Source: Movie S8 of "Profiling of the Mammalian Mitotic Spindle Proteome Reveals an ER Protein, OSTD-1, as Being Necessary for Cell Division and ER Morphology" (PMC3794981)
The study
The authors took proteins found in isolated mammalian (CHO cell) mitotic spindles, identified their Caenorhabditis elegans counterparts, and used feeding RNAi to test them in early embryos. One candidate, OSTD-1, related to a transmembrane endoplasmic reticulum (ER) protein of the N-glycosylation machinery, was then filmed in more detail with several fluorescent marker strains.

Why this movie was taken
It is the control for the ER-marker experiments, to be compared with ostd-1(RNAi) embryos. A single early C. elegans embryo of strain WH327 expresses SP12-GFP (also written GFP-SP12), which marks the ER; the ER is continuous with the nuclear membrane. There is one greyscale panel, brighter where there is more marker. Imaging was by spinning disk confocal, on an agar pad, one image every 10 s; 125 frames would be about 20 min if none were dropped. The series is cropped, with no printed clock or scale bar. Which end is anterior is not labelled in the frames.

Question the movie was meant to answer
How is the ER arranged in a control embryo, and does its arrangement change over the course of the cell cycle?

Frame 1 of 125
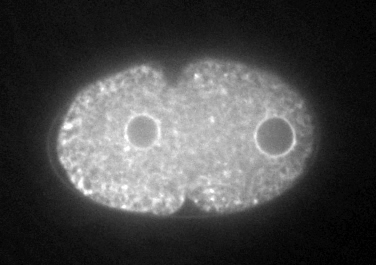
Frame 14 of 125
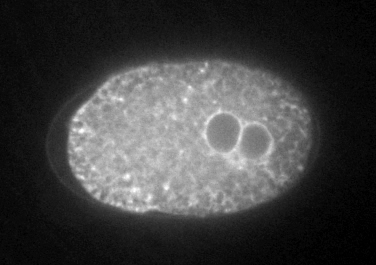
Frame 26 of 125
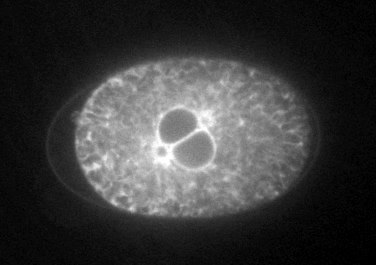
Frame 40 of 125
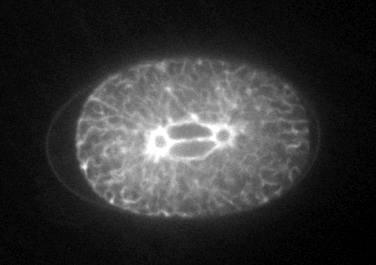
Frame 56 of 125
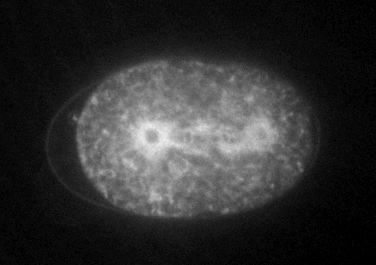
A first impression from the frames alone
The posterior ER may form mitotic strands first and lose them first. Seen: around frames 14-18 the ER near the posterior cortex already forms a coarser mesh with short radial strands, while much of the anterior is granular. Both ends are strand-rich by frames 26-40. At frame 50 long radial strands remain mainly around the anterior pole, and the posterior mesh is already finer; both are granular by frame 54. The notes treat coarsening and dispersal as roughly uniform. Inference: ER state may follow a local signal or microtubules near the centrosomes, which lie posteriorly at meeting and approach the posterior cortex in anaphase. A simple readout of PLK-1, reported elsewhere to be richer anteriorly, would predict the opposite order on entry. A tilted focal plane is an alternative.

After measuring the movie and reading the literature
ER strands may point inward posteriorly first
In one control worm embryo no difference in timing of the membrane network's texture change could be shown between the two ends, but for about a minute near pronuclear centring the strands at the rear pointed inward more clearly than those at the front, and in late anaphase the front briefly kept that pattern when the rear did not.

The tests that would settle this could not be run. There is one control ER embryo, in one focal plane, with no microtubule or kinase marker. What follows concerns that embryo only.

The endoplasmic reticulum of the worm zygote coarsens into strands as the cell enters mitosis and disperses in late anaphase. The first reader proposed that the posterior end does both first. I separated how much coarse texture there is from which way the strands point.

For the amount, a posterior lead is not shown. Contrast half-rise is frame 13.5 anteriorly and 15.8 posteriorly; ridge strength rises at 11.8 and 25.5; by frames 14-18 the anterior is further along, though not separably. On exit the posterior leads by about one frame, with an interval of about six frames either way. An imposed six-frame lead still could not be distinguished from zero, so synchrony is not proved either.

For direction there is a difference in 1 of 1 embryo. At frames 17-22 short inward strands fringe the posterior cortex while the anterior is a mesh. The radial index separates only later: 0.23 against 0.06 at 20-27, excluding zero in 3 of 5 bands. The ends match at 35-42. At 50-52 the anterior keeps alignment (0.16) and the posterior does not (-0.03), in 4 of 5 bands. Against this: half-times of the same index do not separate, an offset exists before strands at 7-12, two other orientation measures are weaker, the anterior is brighter, and eleven windows were tested uncorrected.

My best guess for cause is aster geometry, untested. Pronuclei move from about 0.80 of embryo length to the centre by frame 24, and one tubulin control shows long rays around the anterior pole in anaphase. But posterior alignment peaks when pronuclei are already central, so plain proximity fails; trailing strands would fit. A focus or shape artefact remains a serious rival.

Repetition is poor. Of two RNAi ER movies, one shares the entry sign, confounded by anterior aggregates, and neither repeats the exit order.

The paper describes disperse, reticular, then disperse ER, and Figure 4 skips both windows. The nearest opened paper links asymmetric ER to asymmetric astral microtubules in fly neuroblasts. What is left as new is small: end-to-end strand direction in one worm zygote. The founding worm ER study could not be opened, so absence from print is not claimed.

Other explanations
(1) Focus, haze or shape artefact, about 35%: one plane; anterior brighter; anterior cortex retracts and rounds in frames 11-20; orientation already offset at 7-12. Against: fringe visible by eye; sign stable in 5 of 5 bands at 20-27; ends converge at 35-42.
(2) Chance in one embryo, about 12%: 11 uncorrected windows, no exit repeat. Against: two windows seen by eye as well.
(3) Local biochemical signal switching ER state posterior-first, about 8%: predicts earlier posterior texture, and contrast and ridge point the other way on entry (not separable); a lead of about 6 frames could be missed. The PLK-1 argument is untested: no kinase readout.

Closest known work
Nearest opened: PMC4554919 (passages): fly neuroblast ER partitions asymmetrically to centrosomes, correlating with asymmetric astral microtubules. Same principle; left as new is only the end-to-end orientation of peripheral strands in a worm zygote, n=1.
PMC6713755 (passages): ER binds astral microtubules in M phase without dynein, fly spermatocytes.
PMC3653792 (passages): same WH327 strain; ER cycles between states; no end-to-end timing in passages read.
PMC13380966 (passages): centriculum and microtubules in C. elegans; centrosomal, not peripheral ER.
PMC1087224 (Poteryaev 2005, SP12 study): tried, unavailable; may already show this.
PMC5640700 (abstract only): ascidian cortical ER domain; different structure.

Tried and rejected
Texture scale ratio and ridgeness: no usable separation. Hessian ridge-orientation index: band-dependent, and the 12-40 px band includes pronuclei. Contour unwrapping: smeared strips, lead of few frames or none. Pronuclear segmentation failed after frame 36; centrosomes were not tracked, so distance to the aster was not correlated with alignment. Aggregates in S9 and S10 were not masked.

